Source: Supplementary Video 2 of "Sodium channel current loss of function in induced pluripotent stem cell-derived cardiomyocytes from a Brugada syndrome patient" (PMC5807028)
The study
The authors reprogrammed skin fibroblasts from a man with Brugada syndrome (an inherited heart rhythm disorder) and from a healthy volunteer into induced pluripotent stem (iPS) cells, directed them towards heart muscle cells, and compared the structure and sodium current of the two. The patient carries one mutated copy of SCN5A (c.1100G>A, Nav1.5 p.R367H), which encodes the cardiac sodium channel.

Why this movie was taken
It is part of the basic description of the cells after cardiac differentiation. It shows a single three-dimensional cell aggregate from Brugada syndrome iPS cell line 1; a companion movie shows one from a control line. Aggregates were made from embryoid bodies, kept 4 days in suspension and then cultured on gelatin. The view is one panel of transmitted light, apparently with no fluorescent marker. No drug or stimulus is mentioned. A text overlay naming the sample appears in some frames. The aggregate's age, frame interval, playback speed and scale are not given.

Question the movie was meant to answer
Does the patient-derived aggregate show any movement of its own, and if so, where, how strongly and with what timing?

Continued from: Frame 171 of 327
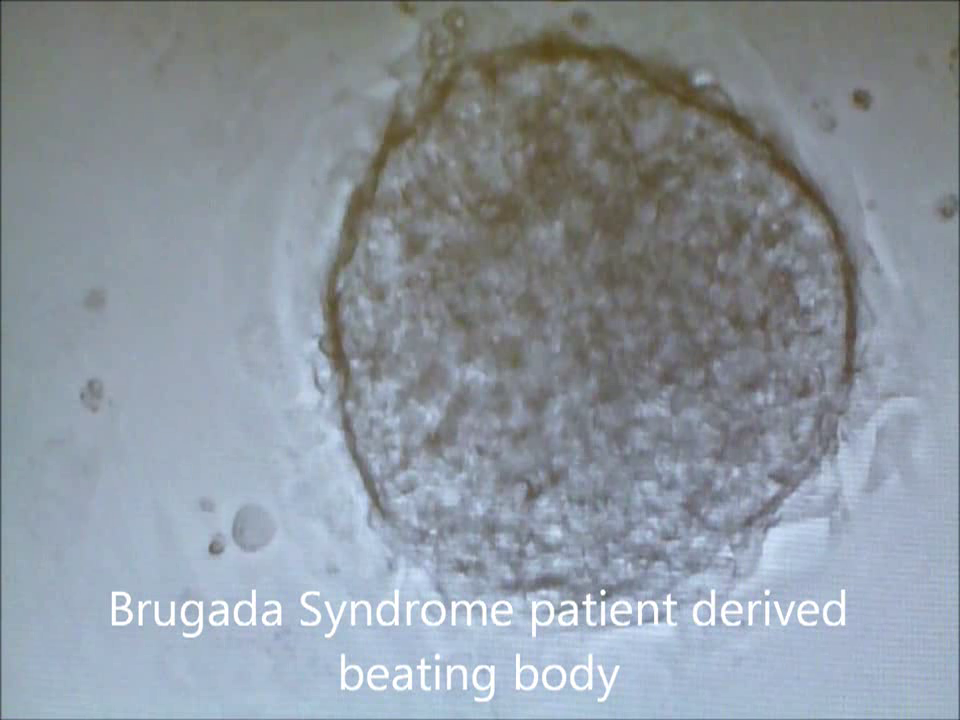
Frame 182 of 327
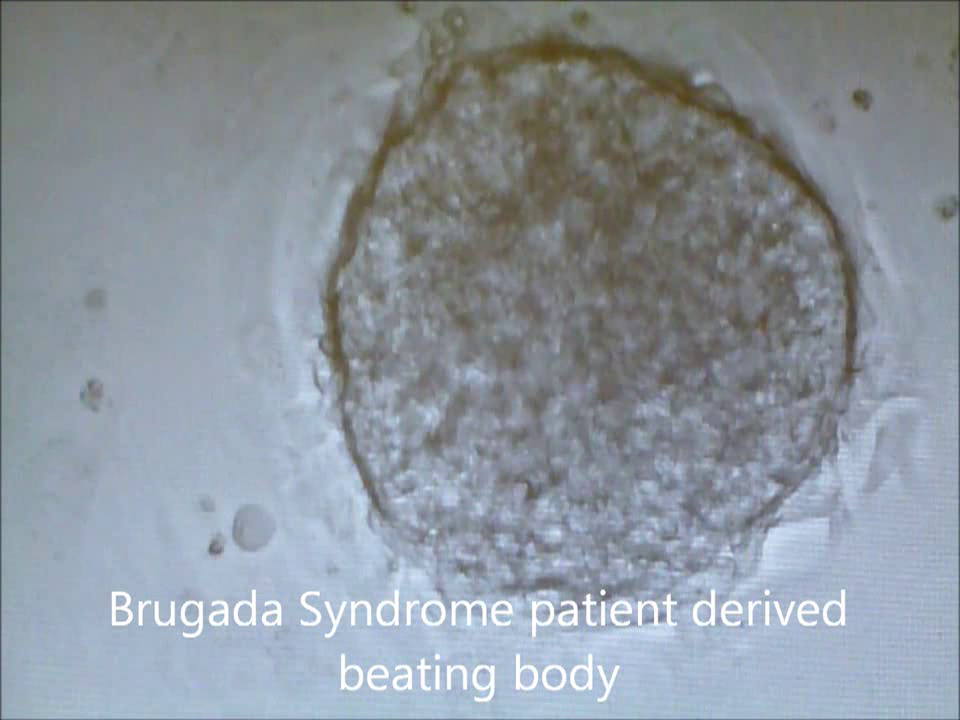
The aggregate rests throughout this interval, with its lower margin spread into the pale fringe, its flank angular beside the sheet-like material and the hook-shaped feature in place. The faint softening of texture by frame 182 moves no edge or landmark, so it is not a contraction.

The tissue has now stayed relaxed for at least 17 frames since the fifth recoil, and 24–26 frames have passed since that beat began. An early beat or a local twitch would have broken this pause, and none is visible, so the fifth contraction was probably followed by the same slow return to threshold in the pacing cells as the others. Resting shape matches that after earlier beats, which suggests the muscle is not building up residual tension, although very small changes in tone would escape this view. The sixth onset is not yet due, so the rhythm remains untested here.

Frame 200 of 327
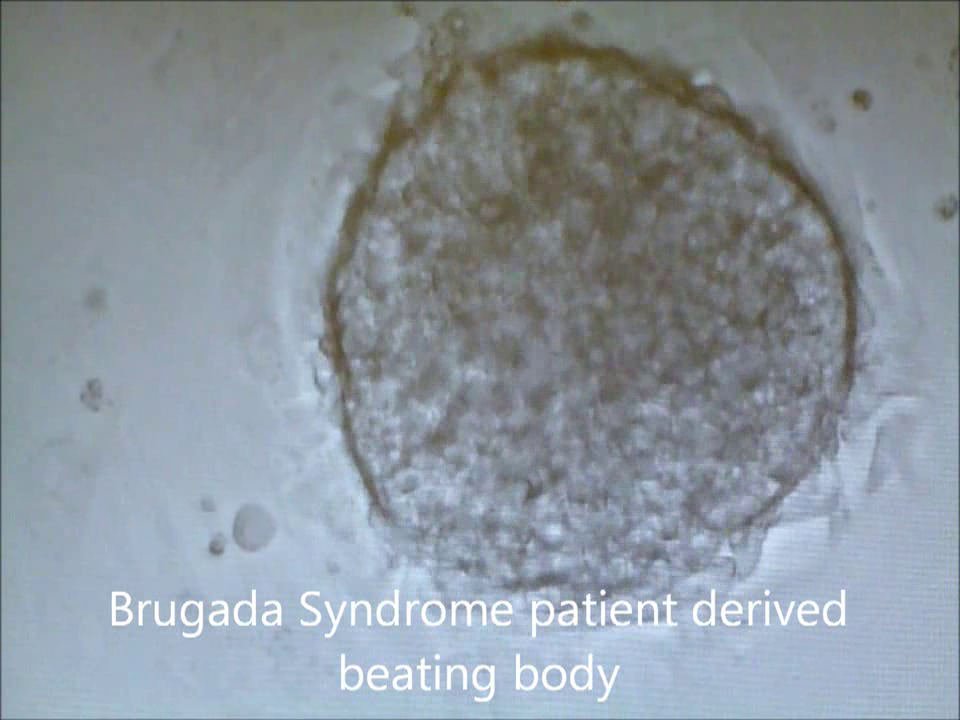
The aggregate fires its sixth beat within the predicted window, so the rhythm passes another test. It is still at rest at frame 191. By 194 the lower margin has drawn in, a dark arc joins the lower flanks and the outline has rounded, a shape it holds at 197. By 200 the arc has opened and the lower tissue has spread most of the way back into its loose fringe.

This interval is 33–38 frames, and the five intervals average about 35–36. Pacing this stable probably means that one dominant group of cells returns to threshold at a near-constant rate and recruits the rest. The contracted state lasts 3–9 frames, with the lower margin travelling farthest and the hook-shaped feature following about half as far, so activation and calcium clearance probably follow much the same course each time.

The uppermost border looks broader at frame 200 than before the beat but is already back near its resting position. The lower margin is the part that lags, with about a quarter of its shortening left, so relaxation is not quite finished there.

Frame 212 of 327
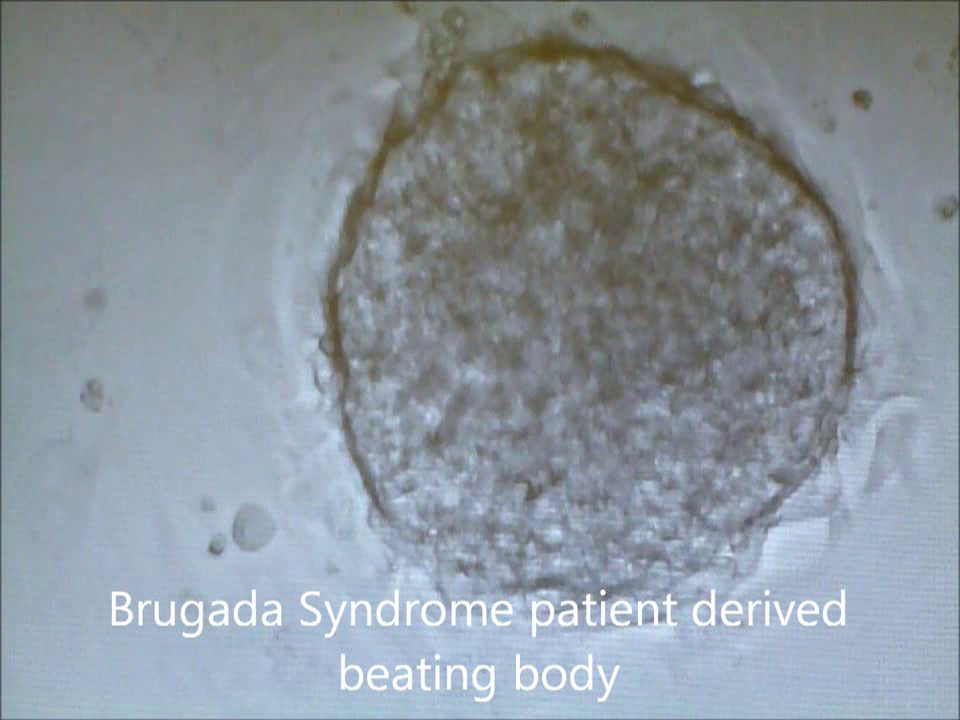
The aggregate rests between its sixth and seventh beats. The lower margin finishes settling into its pale fringe over the first several frames after 200, losing the last quarter of its shortening, and the flank beside the sheet-like material keeps its angular edge. Calcium has thus probably fallen too low to keep cross-bridges pulling, while soft fringe and matrix complete the recoil.

The uppermost border sharpens without a clear shift in position, while fine texture and the nearby sheet-like material sharpen too, so its broad look at frame 200 was probably compression smear.

Some 18–21 frames have passed since the sixth onset, with no afterbeat or local twitch in view. In other heart cells, sodium and calcium channels recover from inactivation after each beat while pacing cells drift back toward threshold; the same is probably happening here, unseen. Steady pacing predicts the seventh onset at about frames 226–230.

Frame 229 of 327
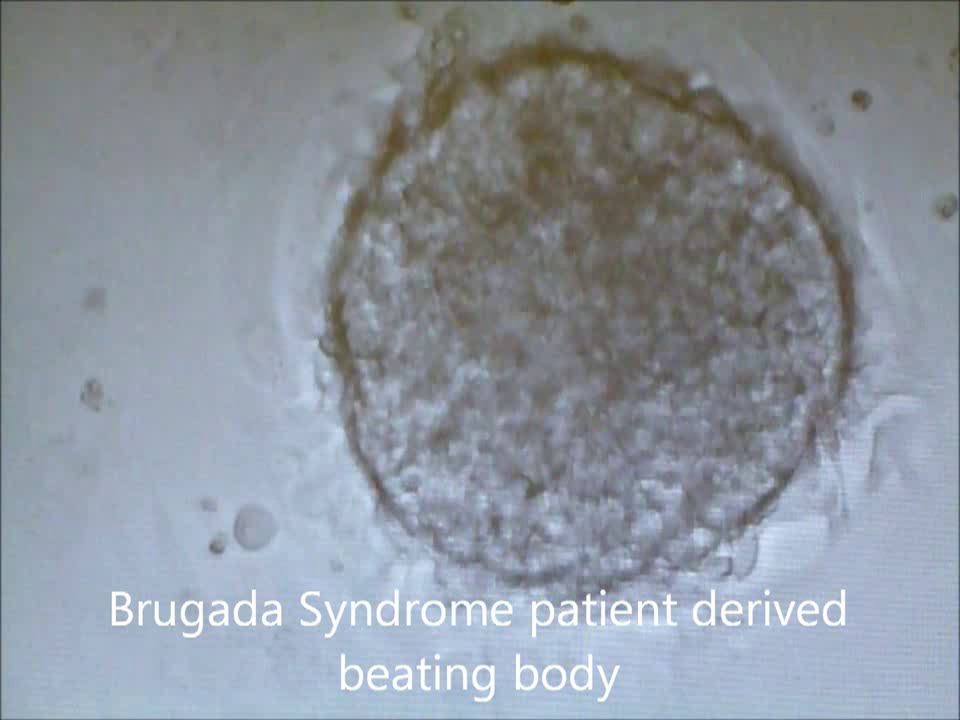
The aggregate fires its seventh beat within the predicted window. It holds its resting shape through frame 226, and by 229 the lower margin has pulled in behind a near-continuous dark arc and the outline has rounded, with the hook-shaped feature following about half as far. This interval is 32–38 frames, and the six intervals average about 35–36, so the pacing cells probably still return to threshold at a steady rate, with no net drift in the rhythm apparent.

The denser tissue draws away from the sheet-like material, which is dragged only about a quarter as far, and leaves small loops and strands of fringe outside the new edge. The outermost fringe is therefore probably passive cells or matrix, partly held outside while muscle farther in shortens. Being pulled along a little suggests that the sheet is mechanically linked to the tissue. Such tethers could store some of the stretch that later pulls the tissue back, although the strands may simply become easier to see once the tissue behind them withdraws. Relaxation from this beat is not yet visible.

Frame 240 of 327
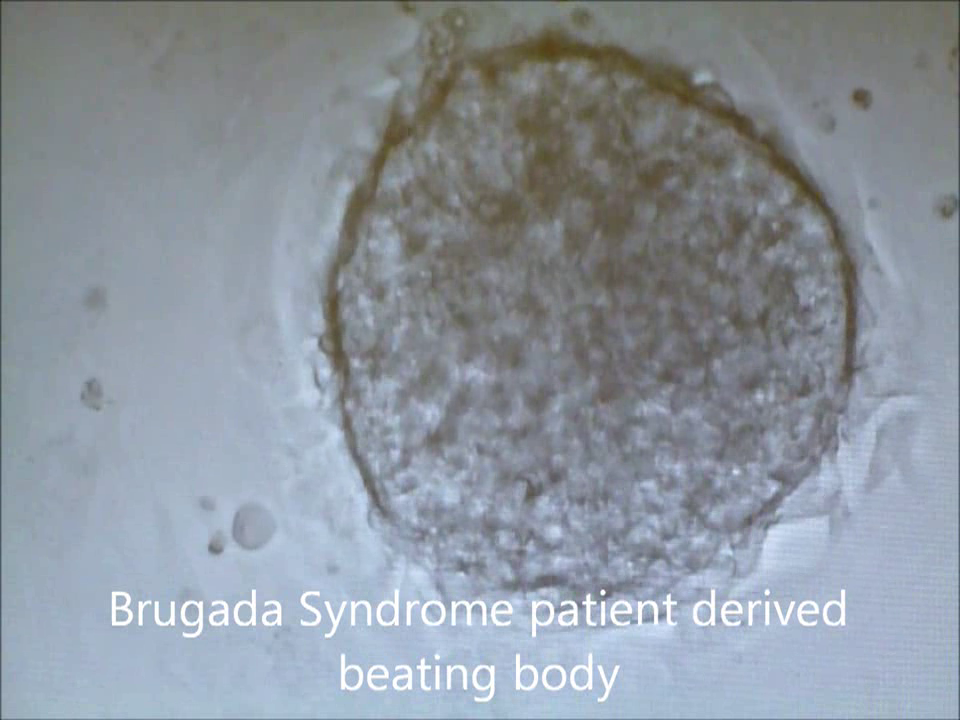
The aggregate completes its seventh contraction and relaxes into another pause. It stays shortened through frame 233, with the continuous lower arc barely changing, then recoils by 235: the margin spreads into its pale fringe, the arc breaks up and the outline turns angular. Most of the return thus fits within about two frames, as fast as the shortening at this sampling, and a small remainder at the lower margin fades by 240. Calcium probably keeps cross-bridges cycling during the hold, then falls low enough for elastic recoil to win.

The denser tissue moves back toward the sheet-like material, which eases outward only slightly, and the loops and strands exposed during shortening largely merge with its edge again. This fits compliant tethers that are stretched and released with each beat, though mere re-covering remains possible.

The contracted state lasts about 4–9 frames, as in earlier beats, and no afterbeat follows through 240, so nothing suggests prolonged activation. Steady pacing predicts an eighth onset near frames 261–265.

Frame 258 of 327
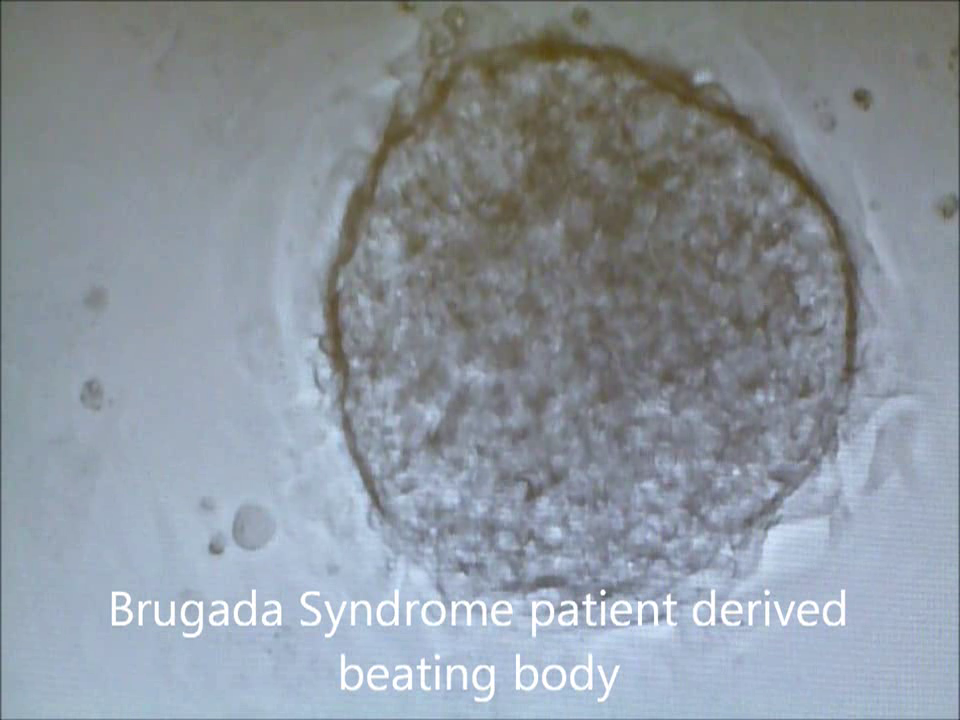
The aggregate rests throughout this interval. From frame 240 to 258 the lower margin stays spread into its pale fringe, the flank beside the sheet-like material stays angular, and the hook-shaped feature holds its place. Small changes in fine texture move no edge, so they do not count as contraction.

The tissue has now been relaxed for at least 23 frames since the seventh recoil, without an afterbeat, a local twitch or a gradual tightening of the margin. Calcium in the muscle cells has therefore probably stayed below the level that engages cross-bridges, while the pacing cells drift toward threshold unseen.

Some 29–32 frames have passed since the seventh onset, so the cycle is nearly complete but not overdue. The absence of an early beat fits the steady rhythm without yet testing it; the eighth onset is still expected at about frames 261–265.

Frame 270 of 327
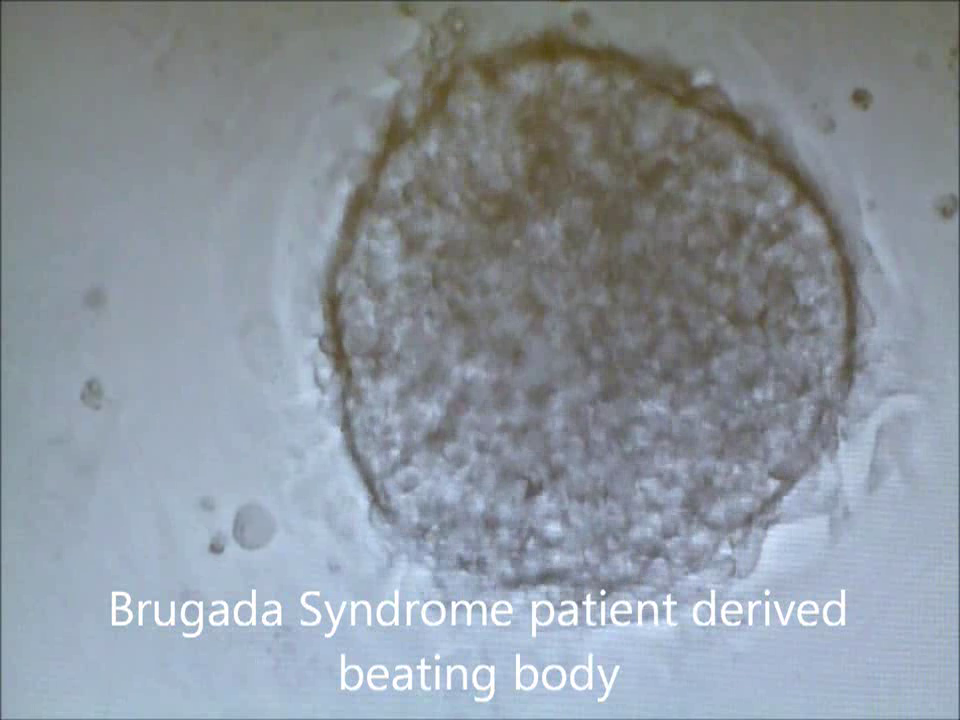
The aggregate fires its eighth beat within the predicted window. It is still at rest at frame 262. By 264 the lower margin has drawn in behind a continuous dark arc, the outline has rounded, and the upper borders have moved inward, while the hook-shaped feature follows about half as far as the margin. The lower margin stays drawn in through 268. By 270 the arc has opened at the flank opposite the sheet-like material, so calcium has probably fallen far enough for recoil to be well under way.

This interval is 33–38 frames, and the seven now average about 35–35.6. The pacing cells therefore probably still reach threshold at a near-constant rate, with no net slowing.

Recoil is uneven at 270: the flank opposite the sheet is about nine-tenths back, the flank beside it about three-quarters, and the lowest margin under two-thirds. The flanks probably finish relaxing slightly out of step because their anchorage differs, although muscle may also be unevenly spread. Steady pacing predicts a ninth onset near frames 297–300.

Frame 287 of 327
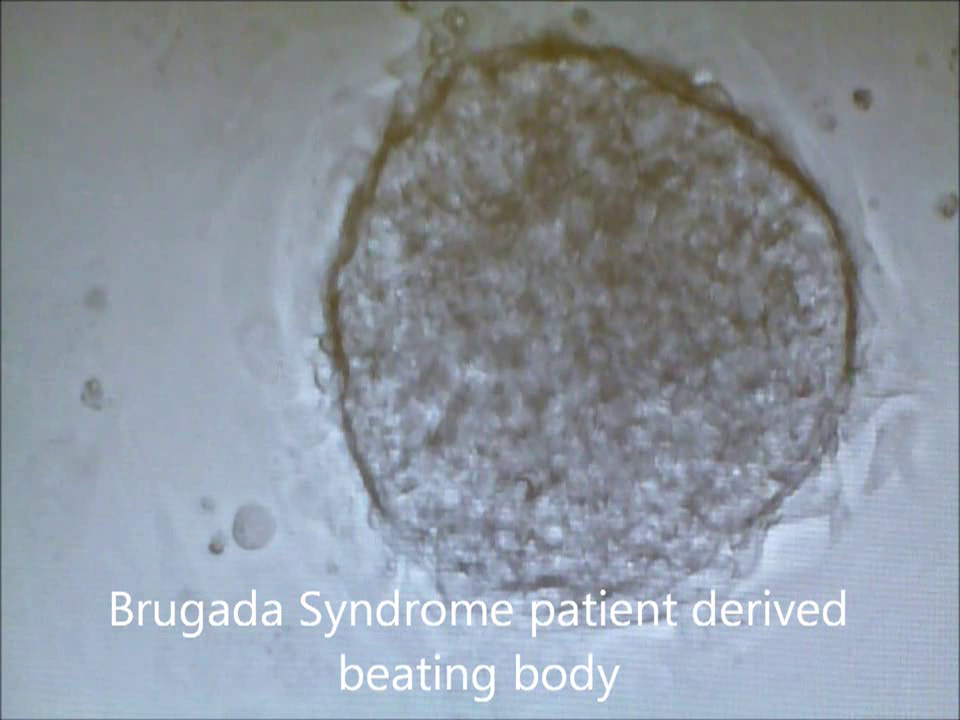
The aggregate finishes relaxing from its eighth beat, then rests. At frame 270 the lowest margin still kept about a third of its shortening; it loses most of this in two frames and the remainder by about frame 276. From then to frame 287 the lower margin, the flank beside the sheet-like material and the hook-shaped feature keep their positions. Faint outlines of the small loops persist in the resting tissue, so the loops alone are a poor sign of unfinished recoil; the shift of the margin itself is the better one, and it supports the two flanks finishing slightly out of step.

The main part of the return is quick and a small slow tail follows. Calcium has probably fallen low enough to release the cross-bridges, and soft fringe and matrix may account for the tail, with no residual tension visible afterward.

No afterbeat or local twitch interrupts the rest. Some 23–25 frames have passed since the eighth onset, so the pacing cells are probably still drifting toward threshold, and the ninth beat is not yet due.

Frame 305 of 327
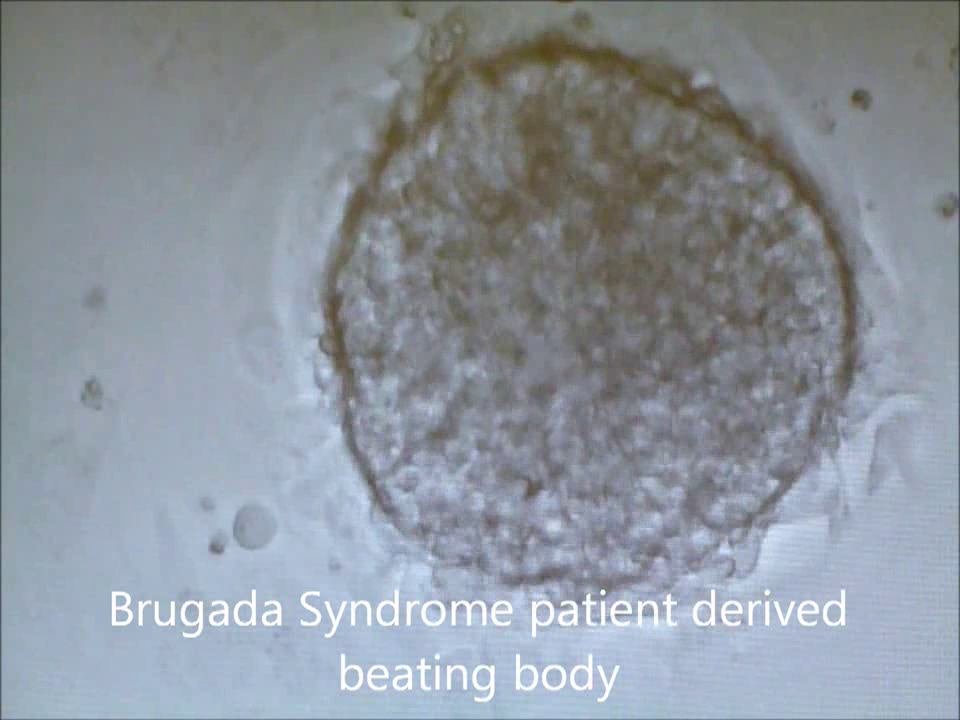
The aggregate fires its ninth beat within this interval and is partway through recoil at its end. Shortening is already under way at frame 299. By 302 the lower margin has drawn in, a dark arc joins the lower flanks and the outline has rounded, while the hook-shaped feature follows about half as far. At 305 the arc is opening: the flanks have lost about two-thirds of their shortening, but the lowest margin has lost only about a third. The same uneven return as in the eighth beat suggests that anchorage or muscle content differs around the edge.

The onset falls within the predicted window of 297–300. The interval is about 35–36 frames, and the eight intervals average about 35, ranging only from 34 to 36. The rhythm therefore shows no slowing, and the pacing cells probably still reach threshold at a near-constant rate.

The upper flank also looks broad at 305 and is still drawn in there, so it too is still relaxing.

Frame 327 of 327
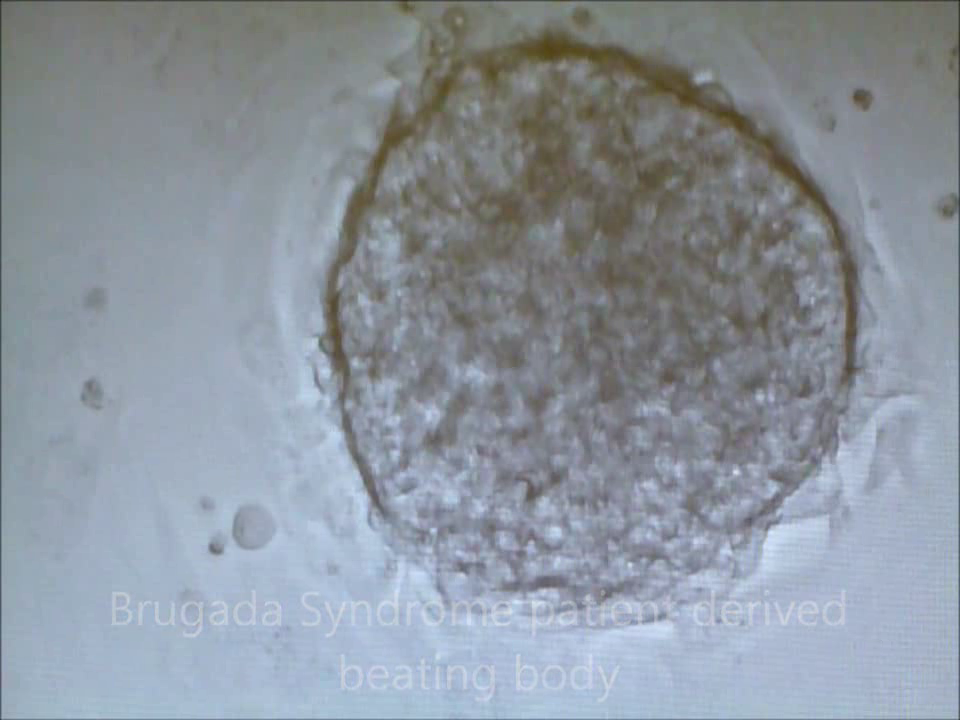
The aggregate finishes relaxing after its ninth beat, then rests to the end of the movie. At frame 305 the lowest margin still held about two-thirds of its shortening; most of that is gone by 307 and the outline is angular by 309, with a small slow remainder that fades over the next few frames. After that no edge moves to frame 327 and the hook-shaped feature holds its place. About 28 frames have passed since the ninth onset, so the missing tenth beat is not a pause: steady pacing would place it at about frames 334–335, after the movie ends.

Overall, this patient-derived tissue beats spontaneously nine times, about 35 frames apart. In each brief twitch the whole aggregate draws inward, with the largest displacement at the compliant lower margin. Its muscle cells probably share one dominant pacing group, coupled by gap junctions. Pacing and contraction therefore work despite the R367H allele, but motion cannot reveal sodium current, arrhythmia risk or any difference from control.

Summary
This aggregate, grown from the patient's iPS cells, works as a small piece of spontaneously beating heart tissue. It contracts nine times with no stated stimulus, reaching half-shortening near frames 18, 52, 87, 123, 158, 193, 228, 264 and 299. Intervals run from 34 to 36 frames, averaging 35.2. The lower margin stays more than half shortened for about 5–7 frames per beat, and the tissue is at or near rest for about three-quarters of the cycle. The whole outline draws inward: the lower margin by about 1.7% of the aggregate's diameter, the upper border by about 1% and the sides by about 0.8%.

In heart muscle generally, pacing cells depolarise to threshold, current spreads through gap junctions, and calcium release makes sarcomeres shorten until calcium is removed. The same chain probably runs here, with passive cells and matrix helping the recoil. Most of the return takes two to four frames; the last tenth or two at the lower margin fades more slowly. The resting tissue drifts by about 1% of its diameter, mainly over the first 80 frames or so, but a distant free body drifts equally, so this is a shift of the view rather than residual tension.

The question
Yes: the movie clearly shows that the patient-derived aggregate moves on its own, and partly shows how. Contractions are visible at frames 18–21, 52–58, 87–93, 123–128, 158–164, 193–199, 229–234, 264–269 and 300–305, with rest between. Movement begins in the same frame all round the edge, so no travelling wave can be resolved. It is largest at the lower margin and falls to a minimum inside. These displacements do not measure force. The rhythm is regular, but without playback speed it gives no beat rate. The origin of excitation and the sodium current remain unanswered. The control aggregate in the companion movie also beats evenly, about 44 frames apart, but one aggregate of each kind at unknown frame intervals cannot show a difference.

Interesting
First, the beats are nearly evenly spaced, with no extra or missed beat. One dominant pacing group probably drives the tissue; I am fairly confident about the regularity, less so about the cause. Voltage or calcium mapping would locate the origin, and longer recordings with gap-junction blockers would test coupling.

Second, displacement grows outward from the interior and is greatest at the loose lower margin; the hook-shaped feature a little farther in moves about half as far. Nearby free bodies and the sheet-like material are also tugged slightly toward the tissue, so some of the pull probably reaches its surroundings. The excess at the lower margin could reflect more muscle there or simply weaker anchorage. The pattern is clear, the cause open. Troponin staining with calcium imaging, then repeating the recording after loosening the attachments, would separate the two.

Third, the tissue fires steadily despite one mutant SCN5A copy. The normal allele or calcium current may carry excitation; this is a guess, since motion does not report current. In other iPS-derived heart cells, a calcium-channel blocker stopped action potentials, and so could the sodium-channel blocker lidocaine, so both currents can matter [PMC3459939]. Tetrodotoxin (at doses high enough for the resistant Nav1.5), a calcium-channel blocker and a funny-current blocker, applied separately to patient, control and gene-corrected aggregates, would show which currents sustain beating. Faster pacing might expose a hidden conduction defect.

